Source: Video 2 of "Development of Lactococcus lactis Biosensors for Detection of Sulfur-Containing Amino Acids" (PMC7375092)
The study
The authors build strains of the bacterium Lactococcus lactis meant to report methionine or cysteine through growth or through fluorescence, and test them in culture and under the microscope.

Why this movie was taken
It is one of four time-lapses comparing two cysteine reporter strains at low (0.07 mM) and high (1 mM) cysteine. Here the strain is WTcys: L. lactis MG1363 with its peptide uptake systems intact, carrying gfp under the cys promoter (the promoter of a putative cysteine transporter operon) in the chromosome. Cells grow on a thin solidified layer of chemically defined medium with 0.07 mM methionine and 1 mM cysteine, at 30°C. Single panel: bright-field (grey) overlaid with GFP (green, reports cys promoter activity). 60x or 100x magnification; frame interval, duration and scale not stated.

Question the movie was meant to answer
How do these cells grow at 1 mM cysteine, and what level of cys promoter activity, if any, do they show over time?

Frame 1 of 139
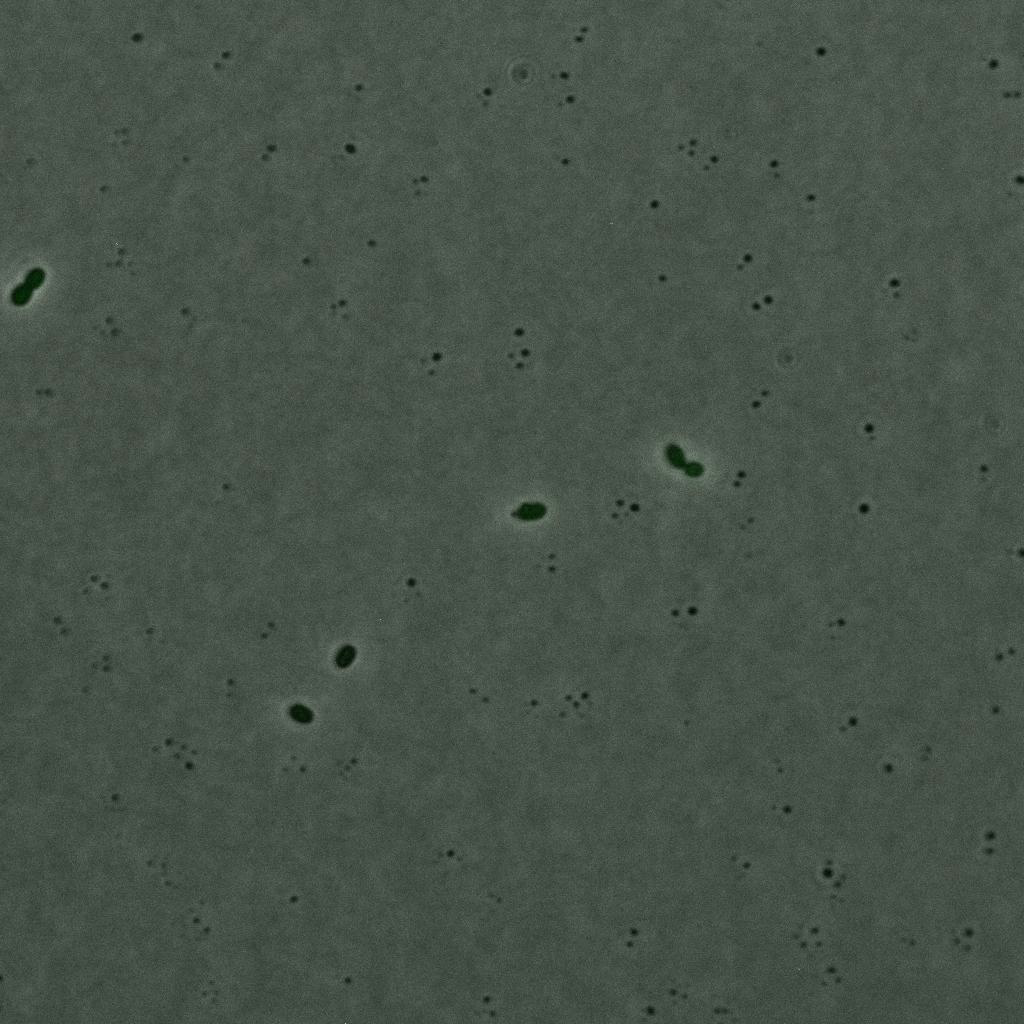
Five founders of Lactococcus lactis, single cells or pairs, sit far apart on nutrient gel, before any microcolony has formed. This ovoid bacterium builds new wall at midcell, pinches in two, and often keeps its daughters attached. Two founders are such pairs with a deep waist, so they were probably caught late in division; the others are ovoid singles. The tiny dark specks are far smaller than a cell and probably belong to the gel or the glass.

These cells ferment sugar for energy and need sulfur amino acids for protein synthesis. In other work on L. lactis, the regulator CmbR activates most cysteine and methionine biosynthesis genes when cysteine is absent [PMC5131005]. If the cys promoter follows that logic, its chromosomal gfp should stay quiet at 1 mM cysteine, and growth should not be limited by cysteine.

For now GFP is weak: both pairs and the single nearest the centre carry a similar low signal, and the two lower singles only about a quarter of that. That could be low expression or stable GFP left from preculture, which growth would dilute, and the dim cells may have lost theirs; one frame cannot separate these.

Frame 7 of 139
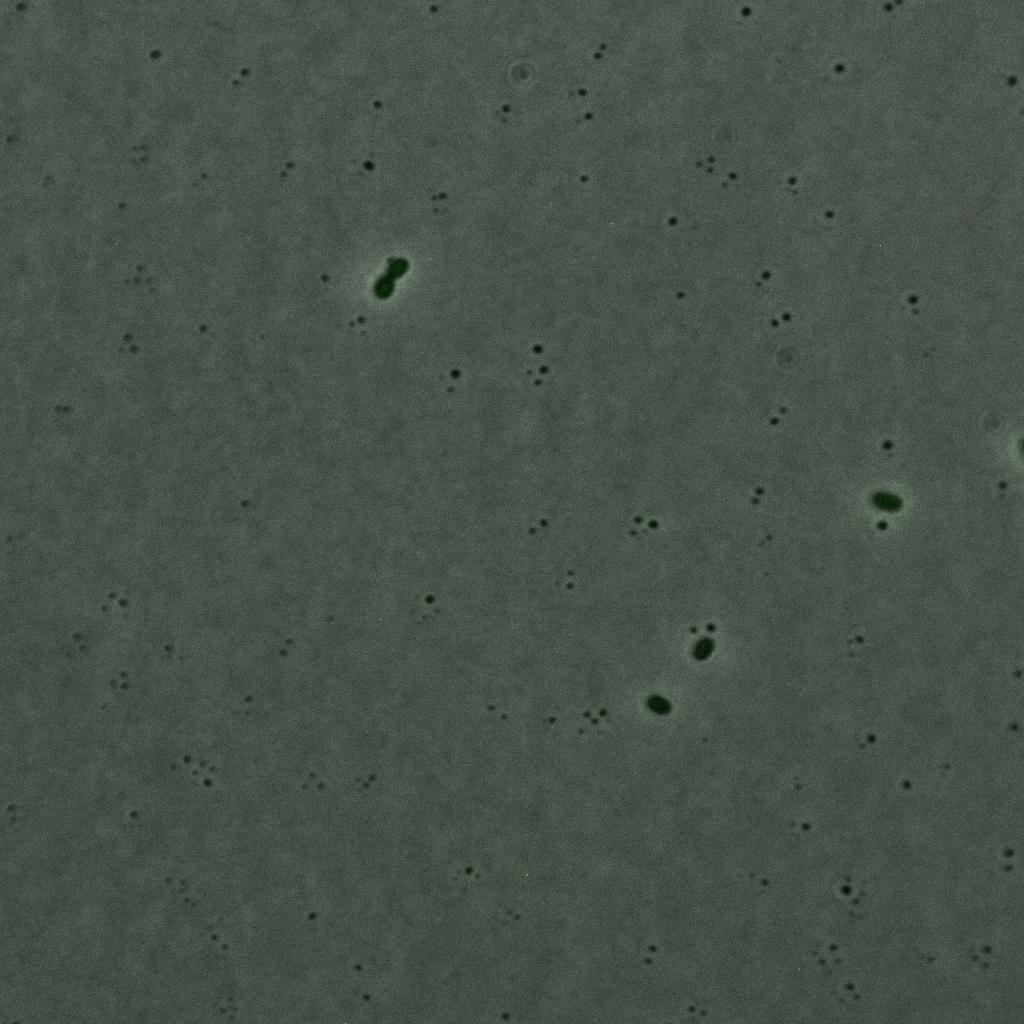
The founders have not clearly grown or divided yet. Each keeps about the same size, no single has gained a waist, and the deeply pinched pair farthest from the others is still joined. This fits a lag in which cells moved to fresh gel adjust their metabolism before adding much mass, but with no known frame interval it may simply be too short a time to see growth.

All the cells slide together by about a third of the field, keeping their spacing, while the specks hardly move. The cell layer or gel is therefore gliding past the plane of the specks, probably the glass, rather than being carried by the stage; L. lactis has no flagella and this is not motility. The other pair is being carried out of view, not lost.

GFP fades by roughly 10-25% in the brighter founders although they have not grown, so bleaching or a focus change, rather than dilution, probably explains the loss. Leftover GFP and low cys promoter activity remain unresolved.

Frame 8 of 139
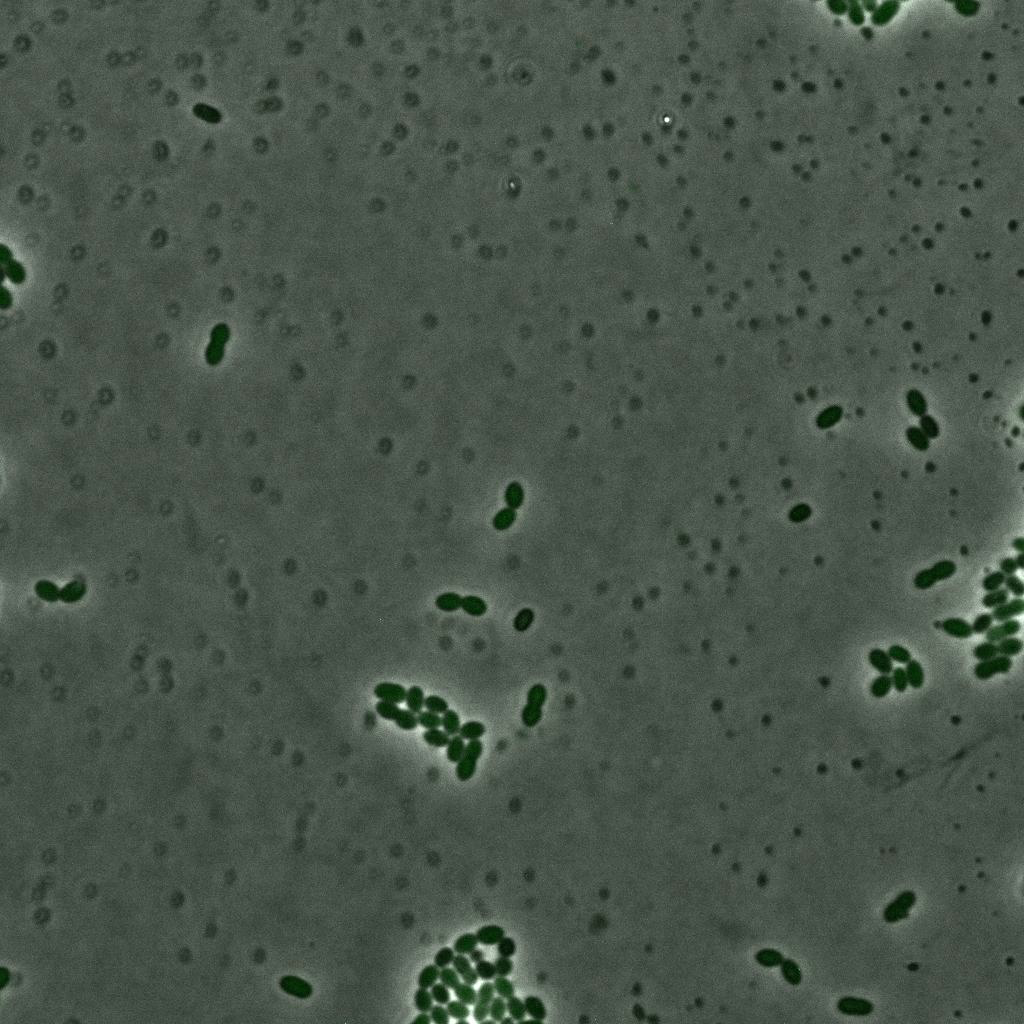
The movie has switched to a different field: none of the earlier founders can be matched to these cells, so the jump from a few cells to dozens is not growth over one interval, and the founders' fate is unknown.

Here *L. lactis* occurs as singles, waisted pairs, a bent trio, a group of six and larger single-layer patches. Ovoid cells split at midcell and stay in contact, so a few generations on the gel could make such patches; cells deposited in clumps could too. Several cells with midcell waists were dividing or had recently divided.

GFP is still weak, though slightly above that of the earlier founders, and a few single cells carry almost none. Cells inside the densest patches look slightly lighter, but bright halos between packed cells could cause that, so it is not evidence of induction. Weak signal fits low cys promoter activity at ample cysteine, or GFP inherited from preculture.

Most specks changed with the field too, so they belong to the sample or glass.

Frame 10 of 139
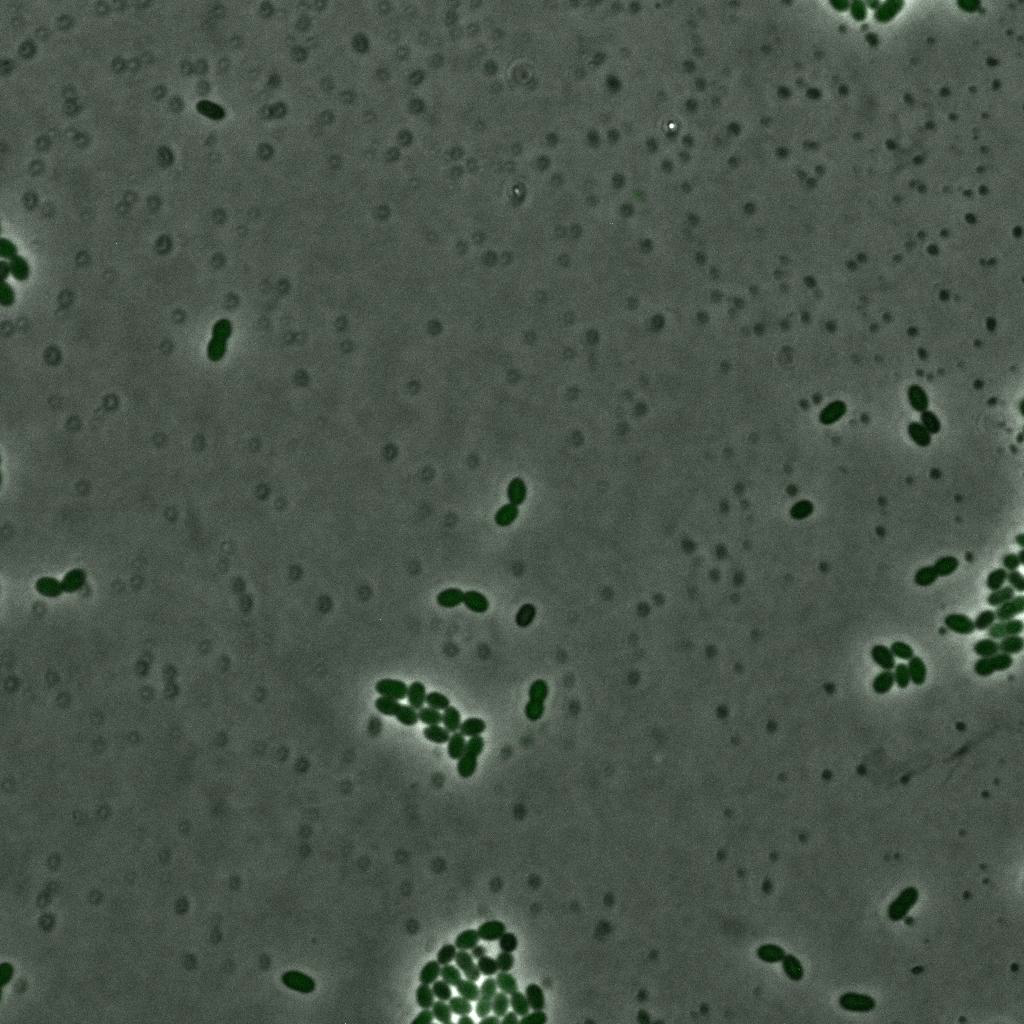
At least one of these bacteria is moving through the last stage of division, so part of this population is growing. In L. lactis, the septum closes inward at midcell before the daughters separate. The waist deepens by about 15% in the pair beside the large patch near the field edge, while the pair lengthens slightly. The waisted end cell of the central patch looks the same as before. No daughters separate fully, and the six-cell group and trio keep their counts, so this interval covers only a small part of a cell cycle.

GFP stays weak without a clear trend, still consistent with a quiet cys promoter. A few cells, including the single beside the central pair and one member of the trio, look darker with less than half the signal of their neighbours. They may express less, or be damaged and have lost GFP; if damaged, they should fail to grow.

The specks shift differently from the cells, so they lie in another plane. The bump on one lower single was such a speck, now separated from it, not a bud.

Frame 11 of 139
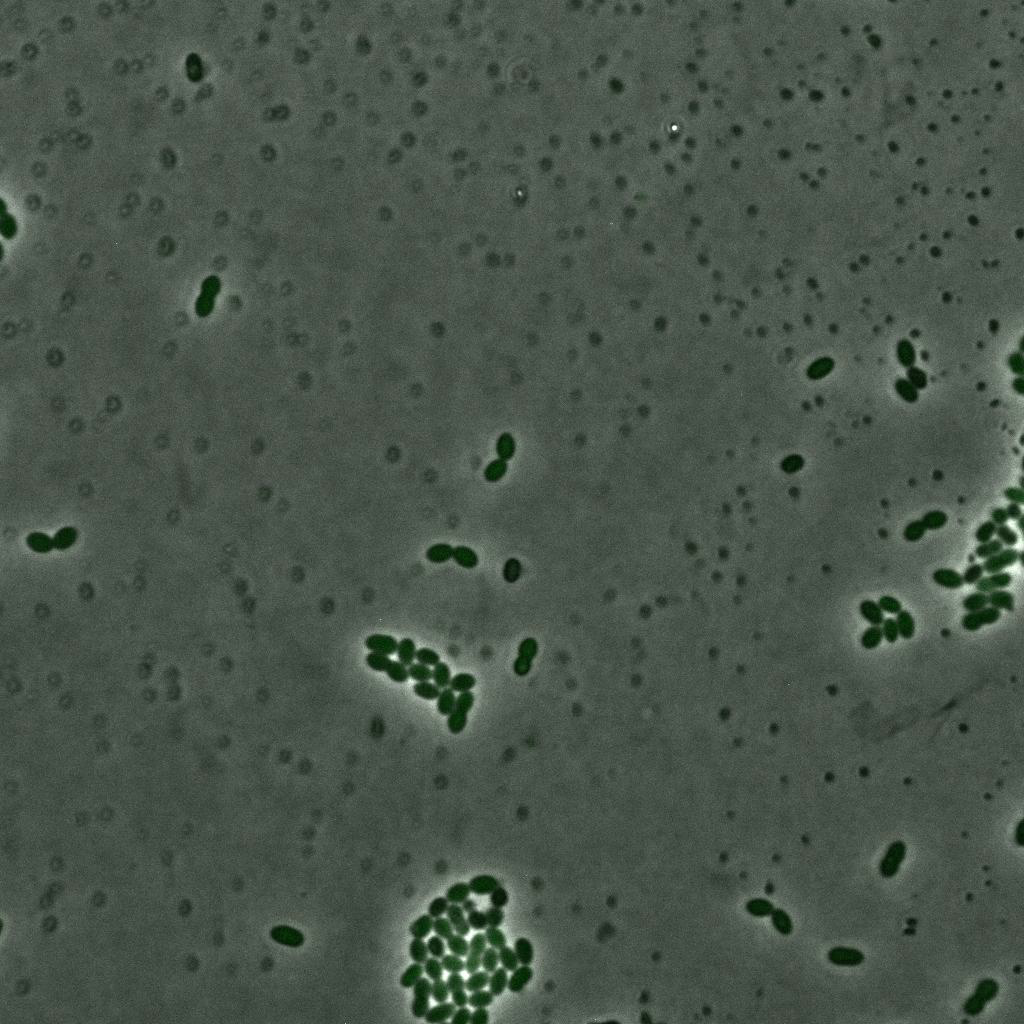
These bacteria did not visibly grow or divide over this interval. The six-cell group and the trio keep their counts and packing, and the waisted pair beside the edge patch is no deeper than before. Septum closure is therefore slow relative to one frame.

The whole cell layer jumps together, so the clump that left view and the extra rows of the lower patch reflect drift, not loss or growth. Several loosely held cells turn during the jump: the isolated single nearest the upper corner swings from nearly lengthwise to upright, and the dark central single and the rod at lower right turn by smaller angles. The gel's movement probably drags them through a liquid film, since L. lactis has no flagella.

GFP remains weak, consistent with low cys promoter activity at ample cysteine. The darker cells, including one trio member, the central single and two in the large patch, stay dark as they shift, so this looks like a property of those cells, not image noise. Whether they are low expressers or damaged remains open.

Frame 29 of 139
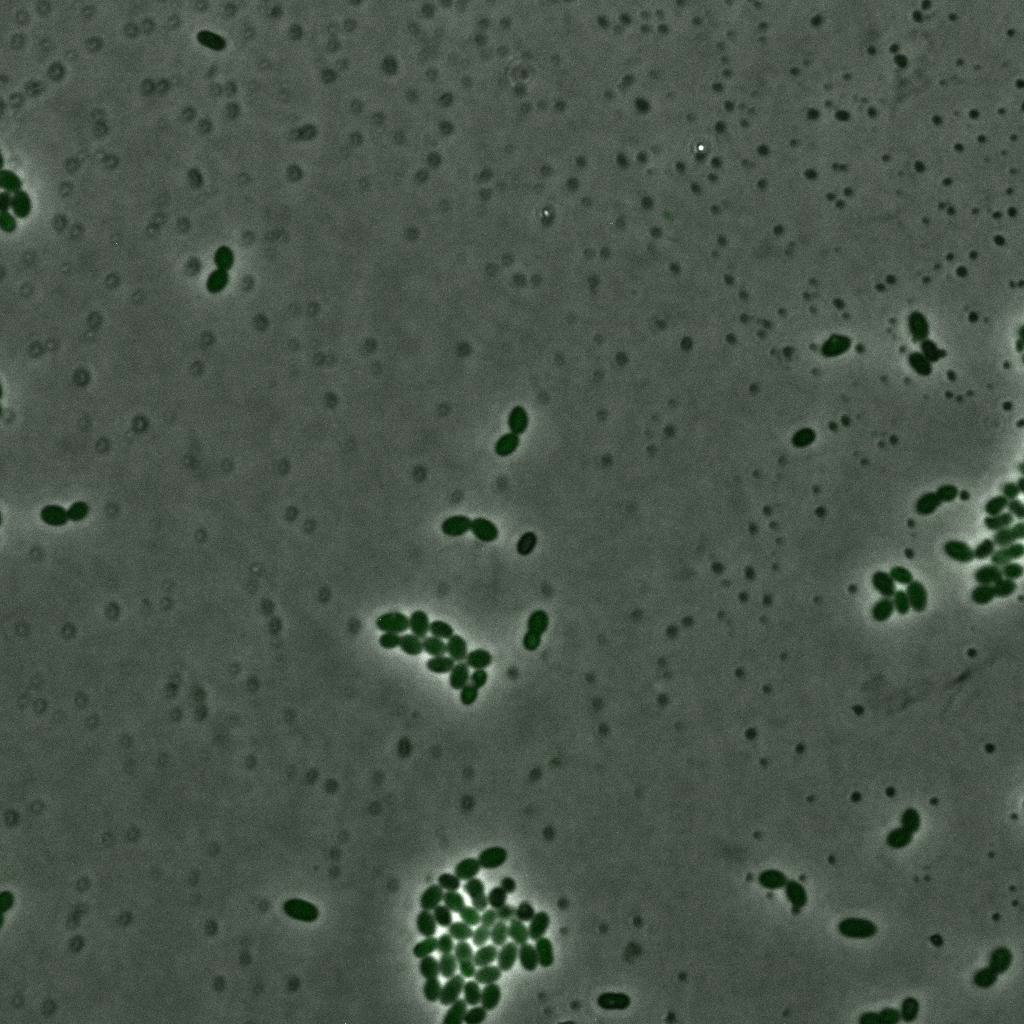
These cells are now growing, slowly, and several finish building their septa. Isolated singles and pairs gain about 10-20% in size, the waisted cell nearest the upper-left edge gradually resolves into two rounded lobes, and a waisted rod in the lower right becomes a bent pair. That bend probably forms as wall hydrolases open the septum unevenly, leaving the daughters hinged on one side. The waisted end cell of the central patch also separates into two lobes.

The six-cell group still has six members, so most divisions here complete septa already under way. The largest patch loosens on one flank early, together with the drift, so its new outline is probably passive rearrangement. The corner single that had swung upright swings straight back, as expected of a cell turned by the moving film.

The dark central single neither lengthens nor pinches while its neighbours grow, which fits damage or dormancy. GFP slips by about 10-15% in growing cells, close to what their enlargement alone would dilute, so much of this weak signal is probably inherited and little cys promoter activity is needed to explain it.

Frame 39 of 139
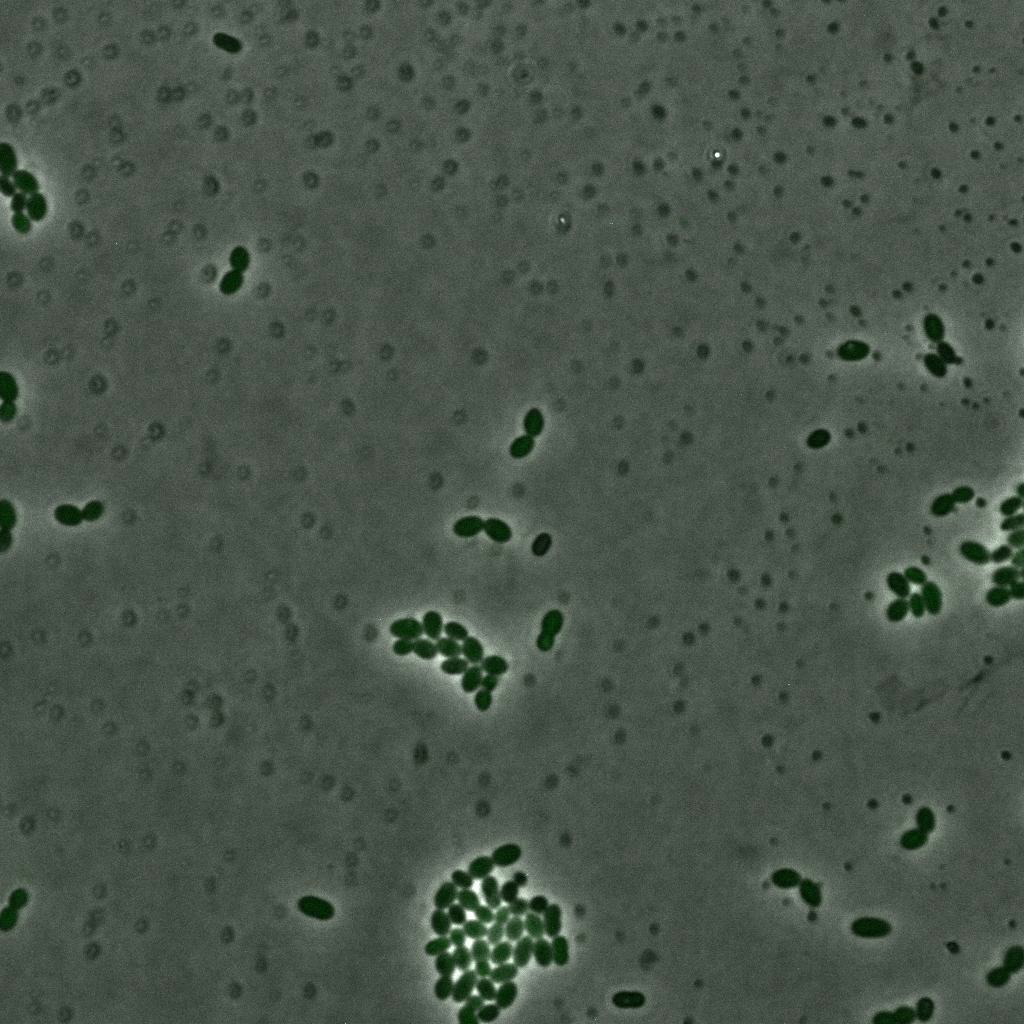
These bacteria keep growing slowly without completing new divisions. Isolated singles and pairs gain roughly 5-10% in size, while the six-cell group still has six members and the hinged pairs stay attached. The two-lobed end cell of the central patch looks no further divided, so septation is not advancing at a visible rate there. This could be late lag, slow wall synthesis after transfer to the gel, or simply a short interval. If cysteine is ample, its supply is unlikely to be the brake, but the movie cannot test that.

The single beside the trio swings from tilted to nearly level, probably turned passively in the liquid film. The extra cells at one edge arrived by drift.

The dark central single still adds nothing while its neighbours enlarge, which strengthens the case for damage or dormancy. GFP stays weak and roughly level in most cells, and it edges up in the bent pair at lower right while that pair grows. Growth should have diluted inherited GFP a little, so a low level of new synthesis probably offsets it.

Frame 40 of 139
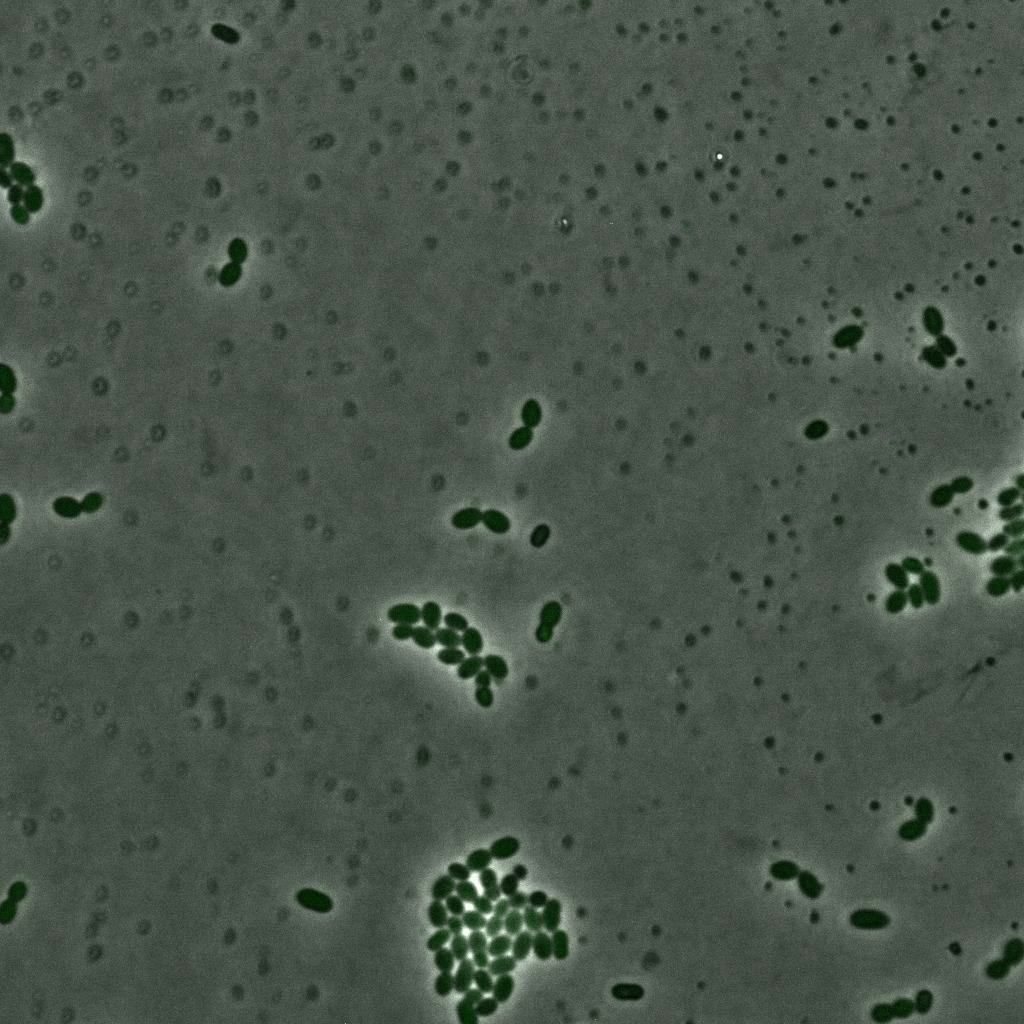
These bacteria add no visible mass and complete no division over this interval: the six-cell group keeps six members, the long singles keep their length, and the waisted cell beside the central patch stays joined. Growth is still too slow to see from one frame to the next.

The contacts between cells are what change. At the tip of the central patch, the small cell swings in between two neighbours and lines up with the end cell, with no gain in number. That is passive sliding, probably because sister cells are held by small, flexible wall contacts in a liquid film that shifts with the layer. The single beside the trio tilts back after lying nearly level, which supports loose attachment rather than directed movement.

As the layer drifts, a speck moves clear of the dark trio member, but that cell still has only about a third of the signal of the trio's upper member. Its darkness is therefore its own, not overlap. The central single also remains dark. GFP shows no consistent change, still consistent with low cys promoter activity.

